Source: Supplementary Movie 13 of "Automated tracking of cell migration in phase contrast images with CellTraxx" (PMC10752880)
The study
The authors present CellTraxx, a program that finds and tracks unlabelled cells in phase contrast time-lapse images, and test it on several human cell lines in random migration, collagen and wound healing assays, alongside other tracking methods.

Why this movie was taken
It is the wound healing test. A dense layer of untreated HT1080 cells (human fibrosarcoma line) was scratched with a 96-well wound maker, washed once, and imaged in an Incucyte S3 with a 10X objective. Single panel, phase contrast, no fluorescent label; one image every 5 min for 15 h (181 frames). Scale bar 100 µm. CellTraxx ran in wound healing mode, meant to track cells at the wound front. Each coloured dot is a detected object in a valid track (one followed for a minimum time) and the line behind it is its path; colours only tell tracks apart. Tracks are drawn only while the object is still present. The thin rectangle is probably the analysis region, set by crop margins.

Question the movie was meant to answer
How do cells at the edges of the scratch move over time, and how well does the software follow them?

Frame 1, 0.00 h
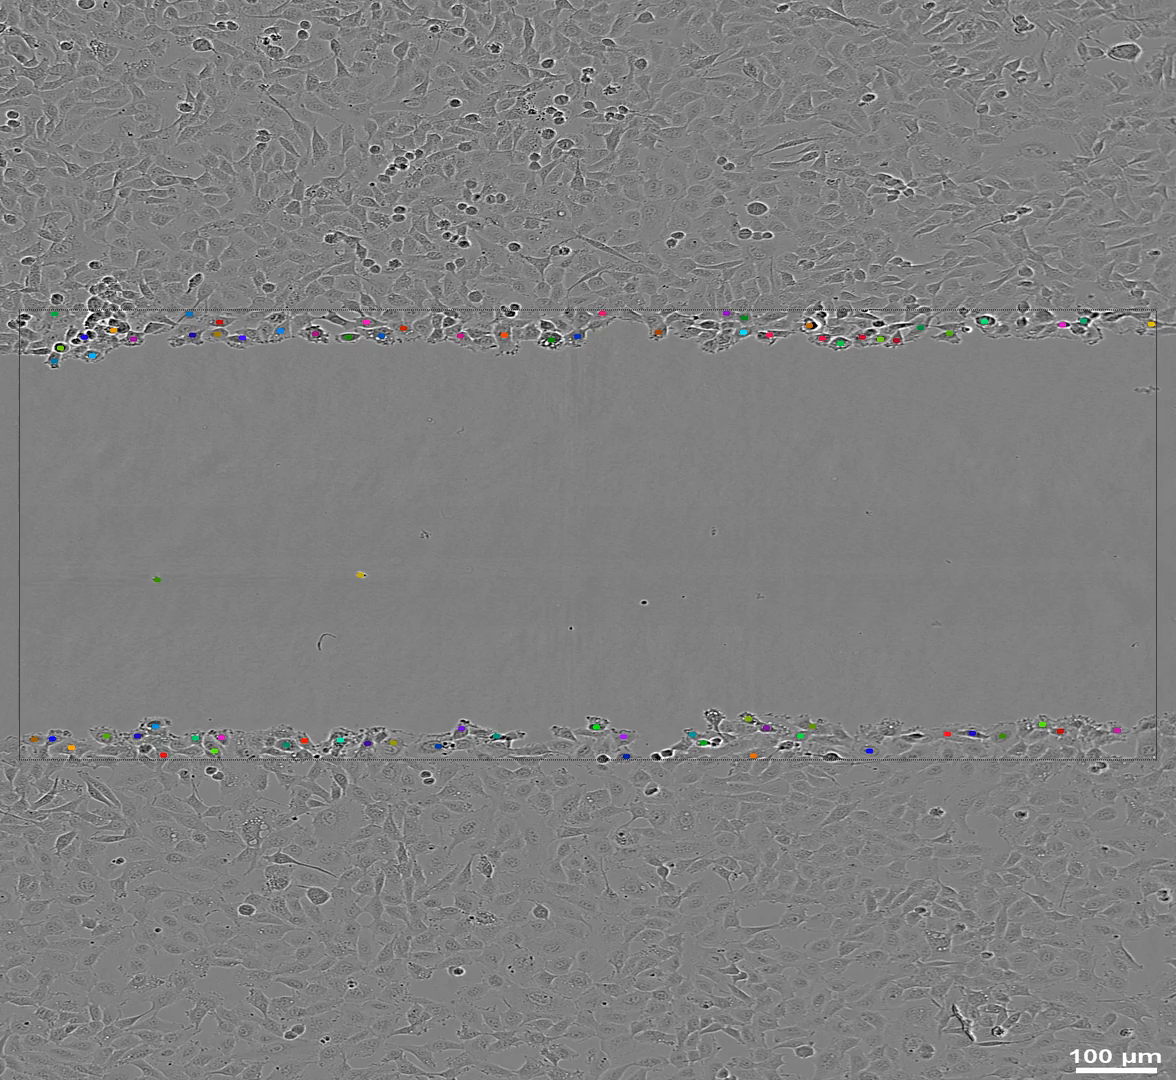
Two dense sheets of HT1080 fibrosarcoma cells face each other across a strip that the wound maker has just cleared, and the assay asks how the cells at each border move into it. These are mesenchymal tumour cells. From other work, they carry activated N-RAS and hold on to each other only loosely, so they often advance as individuals in a loose stream rather than as a tight epithelial sheet. A scratch gives border cells a side free of neighbours; in epithelial sheets, free space alone is enough to start movement at the edge (PMC3167843). There, Rac-driven actin assembly can push out a lamellipodium, new integrin adhesions grip the substrate, and Rho-driven myosin contraction pulls the cell body along, while contact with cells behind discourages retreat.

At this moment the system is wounded but closure has not begun: the gap is about 670 µm wide (the frames are squeezed to about two-thirds across the wound, which is allowed for here and below) and empty of spread cells. Border cells look crumpled and bunched, with ragged, bleb-like margins and no broad lamellipodia, probably from mechanical damage and torn adhesions. Farther back, cells remain flat, spindle-shaped or polygonal. The scattered round, refractile cells, more common in the upper sheet, could be dividing, dying or loosely attached. Tracking dots mark mostly border cells, but two sit on tiny isolated objects in the gap, probably debris.

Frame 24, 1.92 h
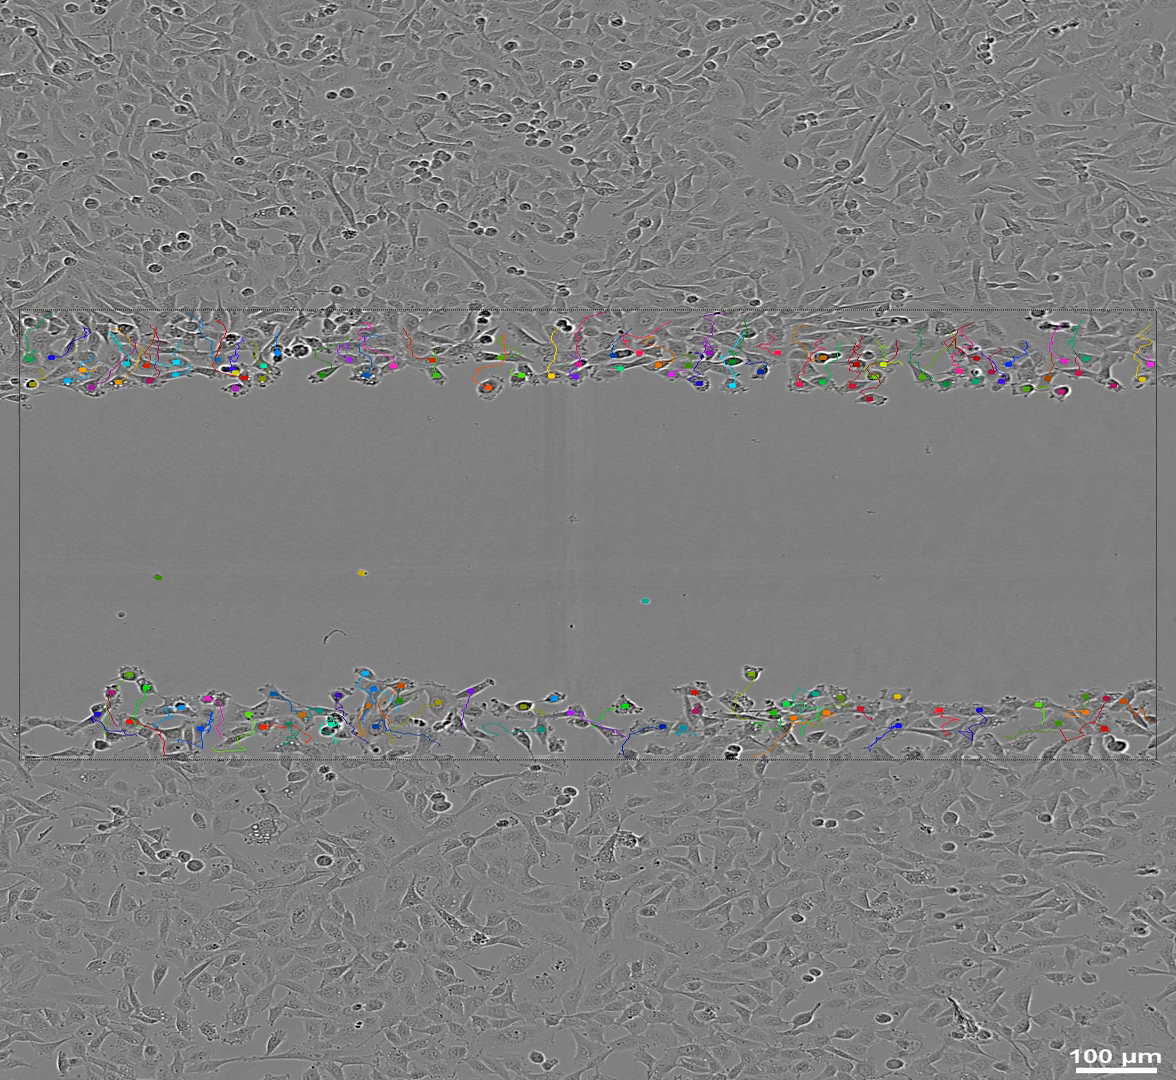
Border cells have recovered from the scratch and begun closing the wound, with almost no lag. By 0.33 h their crumpled margins are spreading, and by 0.67 h several in the lower sheet have broad, ruffled fronts facing the gap, as expected if Rac-driven actin assembly is concentrated on the neighbour-free side. The upper border then advances about 80 µm and the lower about 60 µm, narrowing the gap to about 540 µm, or some 35 µm/h per side.

Migration rather than spreading alone drives this advance: tracked cell bodies move, about 70 µm gapward for a typical upper cell and 40 µm for a lower one, and cells behind follow into the space, many stretched into spindles. Every cell followed throughout gains ground, but paths bend and run partly sideways. The upper front stays the more even of the two, though one of its cells already stands ahead of it; the lower front opens holes, and individual cells have separated ahead of it by 1.92 h, consistent with weak cell–cell adhesion. Division cannot be excluded as a minor contributor. The tracked specks in the gap barely move, supporting debris.

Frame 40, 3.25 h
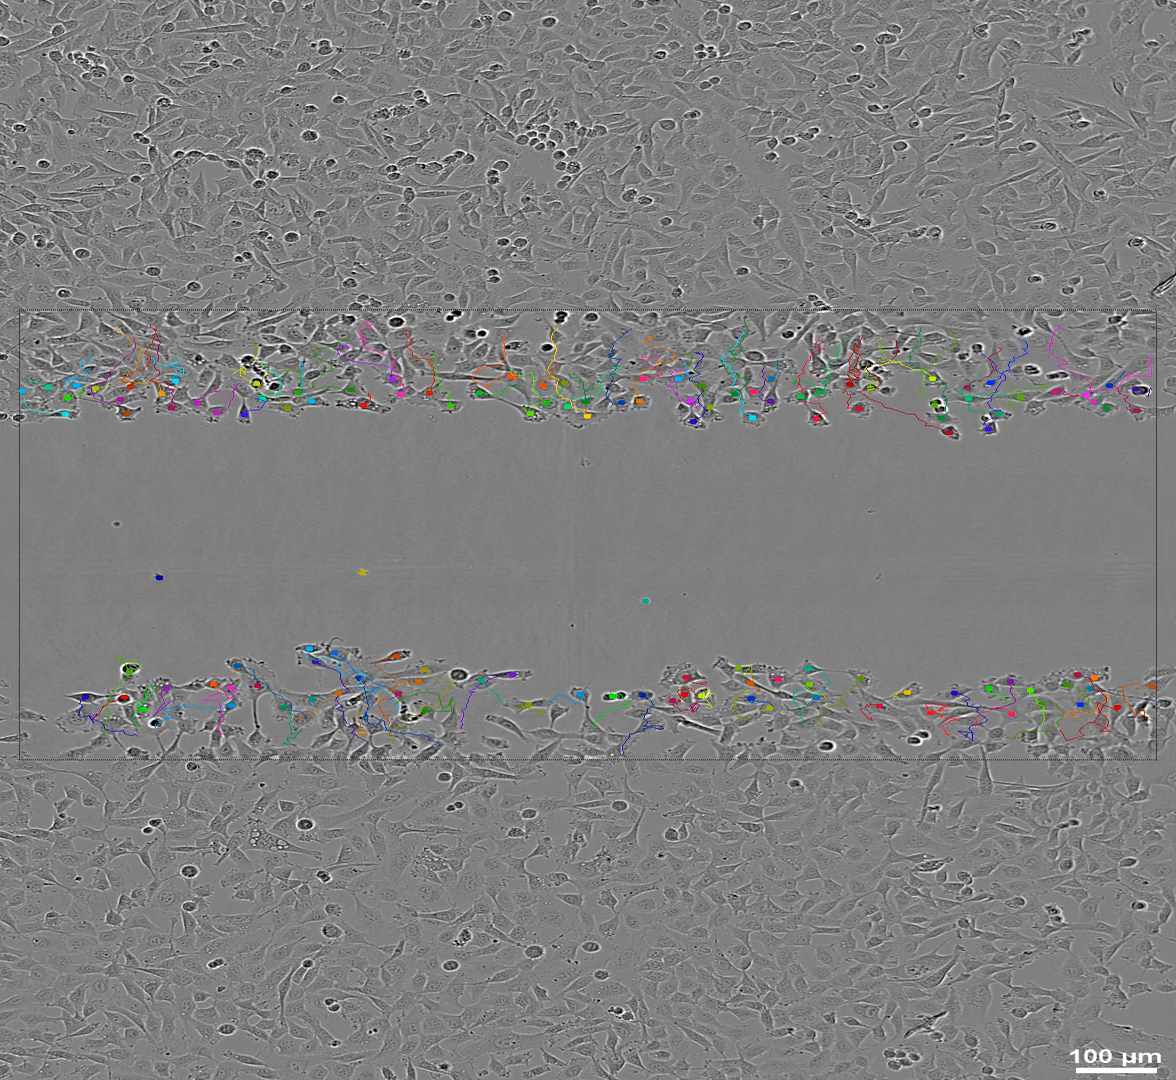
Both sheets keep closing the wound by migration at a similar pace: the gap narrows from about 540 to 450 µm, roughly 33 µm/h per side, but unevenly. The upper front now breaks into lobes and clefts. The cell already ahead of it travels about 115 µm from 1.92 to 3.25 h (around 85 µm/h), some 100 µm of it along the border, so individual motility far exceeds net closure and much of it is spent sideways. Weak adhesion probably permits this.

Moving ahead alone confers no lasting lead. One cell separated from the lower sheet shifts little while its neighbours spread up to it. Another, which had run about 110 µm into the gap by 1.92 h, rounds by about 2.6 h and looks like a doublet at 3.25 h, so division stops its advance. The lower sheet moves forward in clusters and barely moves where sparse.

Proliferation therefore has direct support. A second lower-border cell rounds by about 2.8 h and is a tracked doublet at 3.25 h; a cell at the upper front probably does the same. Mitotic rounding likely disassembles adhesions and pauses migration, so division adds cells, but too few to drive this closure.

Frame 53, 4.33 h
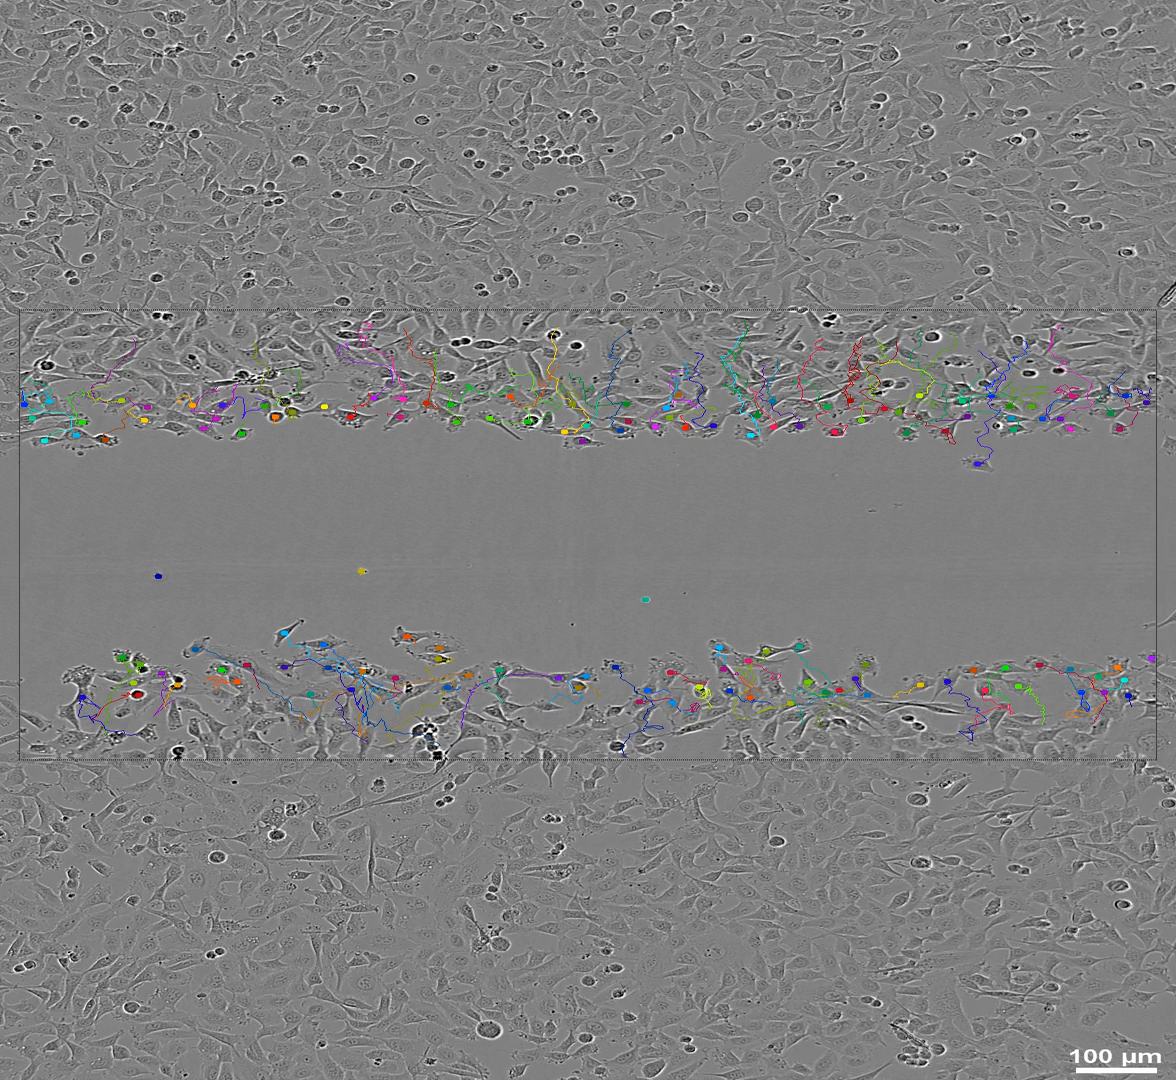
The two sheets keep closing the wound only slightly more slowly, narrowing the gap from about 450 to 385 µm, near 30 µm/h per side. Loose single-cell advance now shows on both borders. One upper-front cell moves about 65 µm into open space, and in the lower sheet a leading cell pulls away as a narrow spindle.

Another lower-front cell shows a detachment step: it is extended at 3.83 h, compact at 4.00 h, then spreads again beyond its neighbours. Probably myosin contraction pulled in its rear once adhesions there let go, and new protrusion followed. Part of the sheet's sparse middle stretch, which had lagged, now gains about 50 µm, so low density does not prevent advance. Holes persist behind the lower front, so cells spread apart as they advance.

Division remains a side contribution. A round cell near the lower front becomes a doublet by 3.42 h and its daughters probably flatten by 3.83 h, ready to rejoin migration. Refractile, clustered bodies deeper in that sheet could be dying or loosely attached cells.

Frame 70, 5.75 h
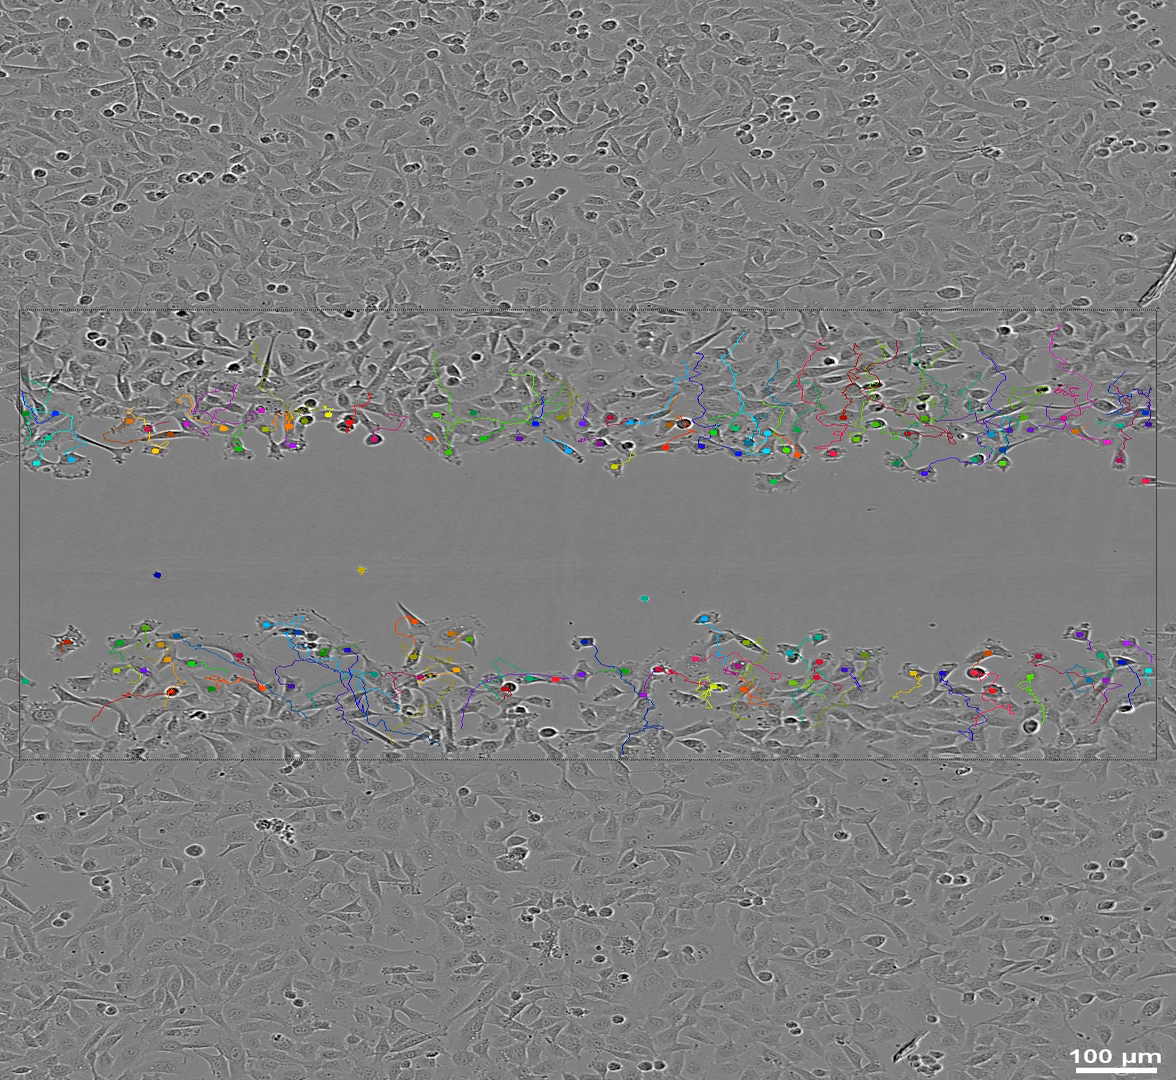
The sheets keep closing by loosely coordinated migration, narrowing the gap from about 385 to 310 µm, close to 25 µm/h per side. Leadership at the border changes hands. In the sparse middle of the lower front, a cell nearly still until 4.83 h then pulls about 55 µm obliquely ahead; its path starts some 200 µm back, so a follower became a leader, unless the tracker swapped identities.

Leading cells still do not simply run across. One in the lower sheet is compact from about 4.58 to 5.00 h, then stretches into a gapward spindle with little net travel, and the upper-front scout turns and travels about 65 µm sideways while neighbours catch up and another upper cell pulls ahead. With few neighbours to restrain or polarise them, they probably stall or turn when protrusion fails to persist.

Division continues at the upper front, where two cells round by about 4.7 h and one is a doublet by 5.2 h. A refractile clump in the lower sheet largely disperses by about 5.2 h while the cells around it stay spread, and a string of round cells in the upper sheet is gone by 5.5 h. This favours loosely attached or floating cells, although some in the string could be dividing.

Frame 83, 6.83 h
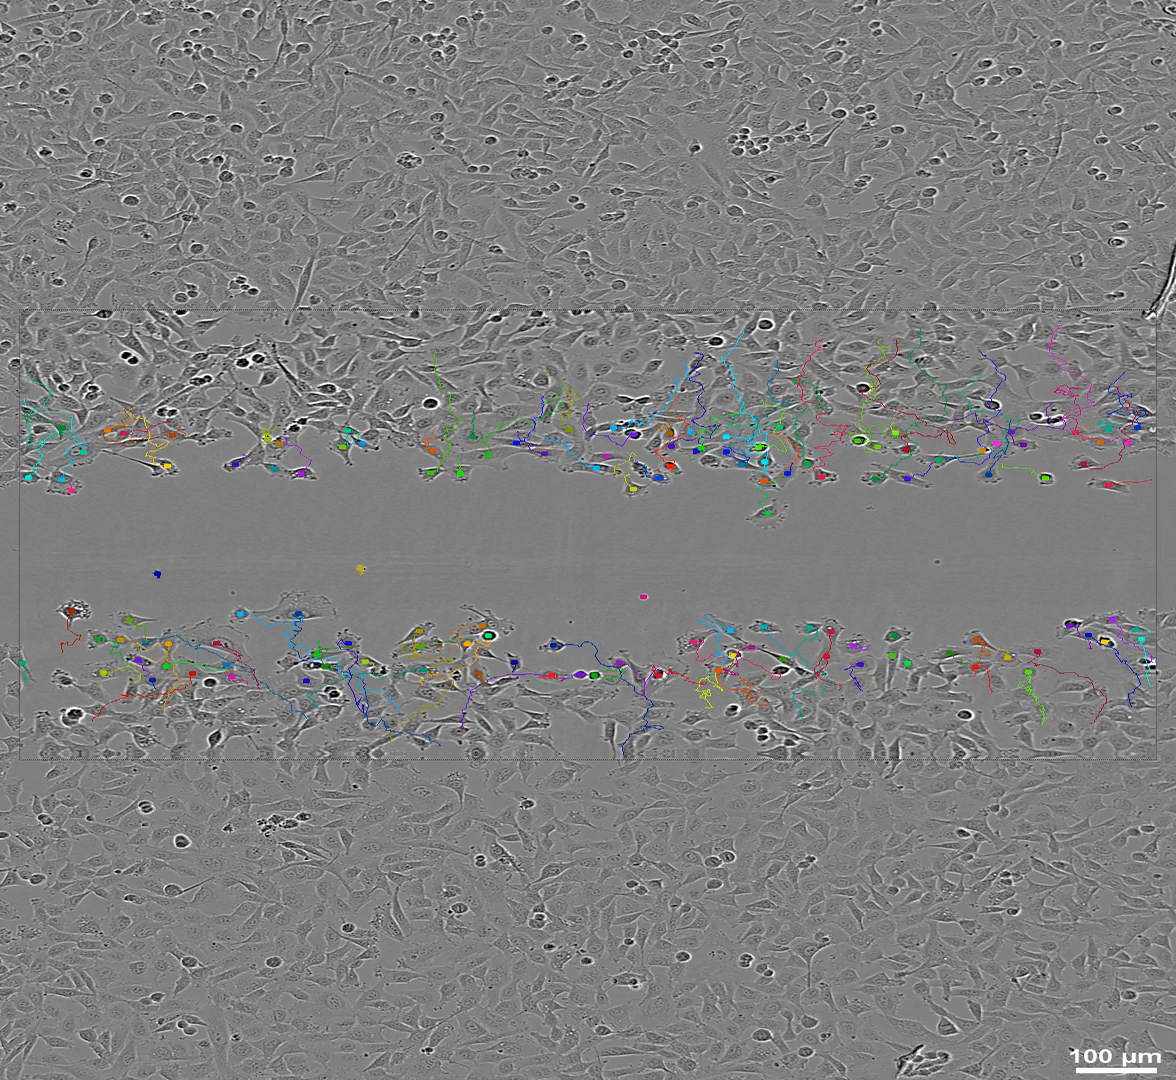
The two sheets keep closing the wound a little more slowly, from about 310 to 265 µm, near 20 µm/h per side, and much of the cells' movement runs along the border. The lower-front spindle that pointed gapward at 5.75 h pulls in beside a neighbour by 6.08 h, then travels about 80 µm sideways. The leader in the sparse middle also drifts some 40 µm sideways without gaining ground. Their protrusions probably lose persistence, or contacts redirect them.

Leaving neighbours does not always stall a cell: an isolated lower cell and an upper scout each advance roughly 55 µm into the gap. By 6.1 h, a lower-front cell has spread a broad fan, probably a Rac-driven lamellipodium, facing open space. Meanwhile part of the upper front splits into clusters separated by clefts, again suggesting weak cohesion.

Near the lower front, a cell newly rounds by 6.83 h, probably for mitosis, though detachment is possible. One stationary gap speck loses and regains its track, so new tracks need not mean new cells.

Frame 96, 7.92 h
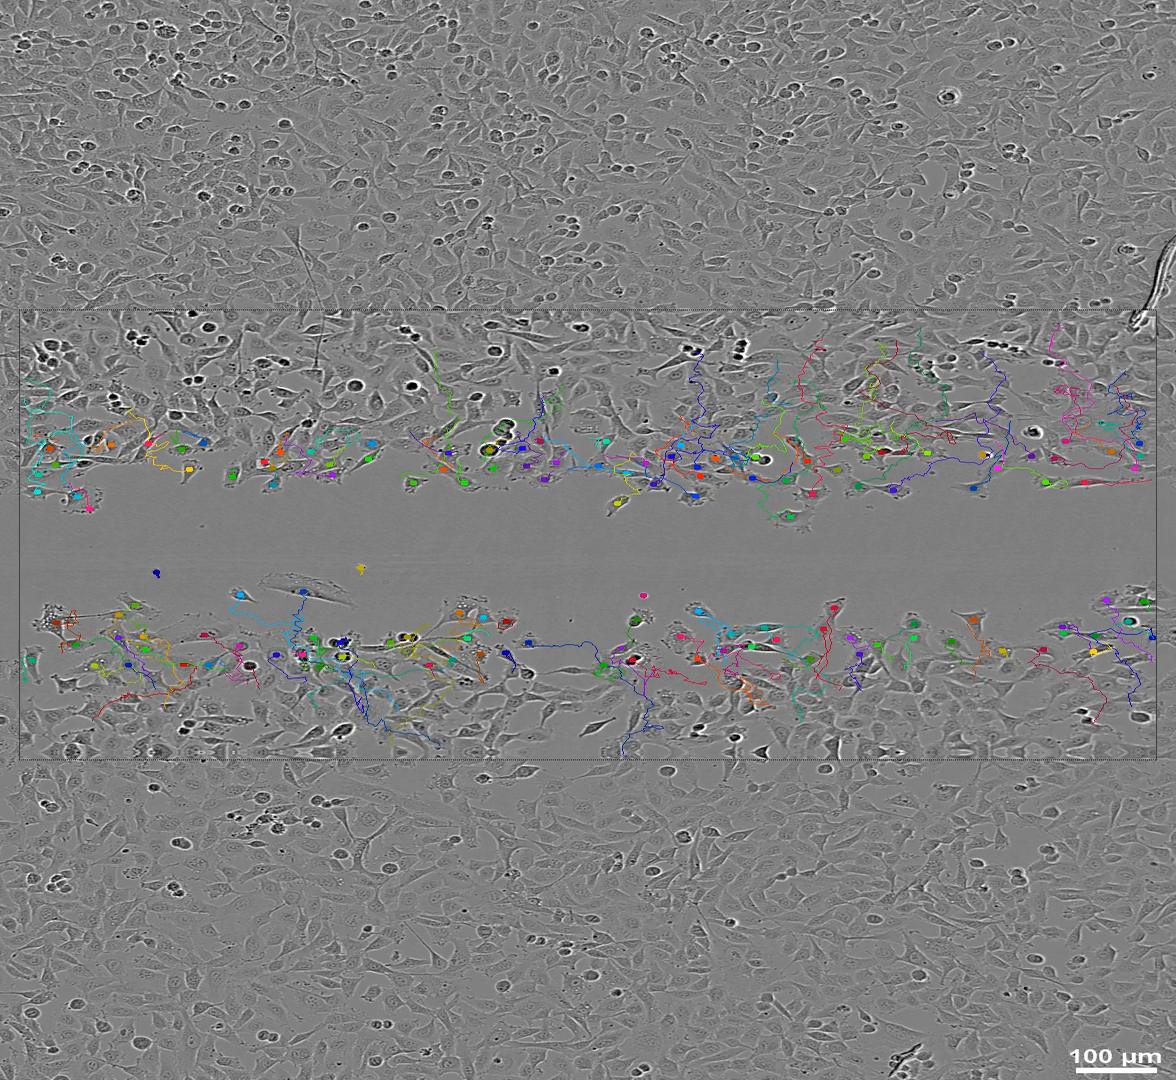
The sheets keep closing the wound by loosely coordinated migration at a similar pace: the gap narrows from about 265 to roughly 210 µm, some 20–25 µm/h per side. Persistence now separates the leading cells. The fan-shaped lower-front cell keeps its broad edge toward open space and advances about 40 µm broadside, its body stretched parallel to the wound. This suggests stable front–rear polarity, probably sustained by Rac-driven actin assembly. By contrast, the upper scout drifts about 30 µm sideways, the isolated lower cell slips back some 20 µm toward its neighbours, and the leader in the sparse middle moves another 30 µm sideways. Nearby, a follower moves roughly 60 µm gapward as the string of border cells breaks up, opening space behind.

Division continues at the lower front. Two cells round during 7.33–7.75 h and are doublets by 7.92 h, while the cell rounded at 6.83 h becomes a doublet by about 7.3 h and flattens by 7.6–7.75 h, favouring mitosis over detachment. At the upper front, two unusually large round bodies appear by 7.75 h; they could be entering mitosis or be swollen, dying cells.

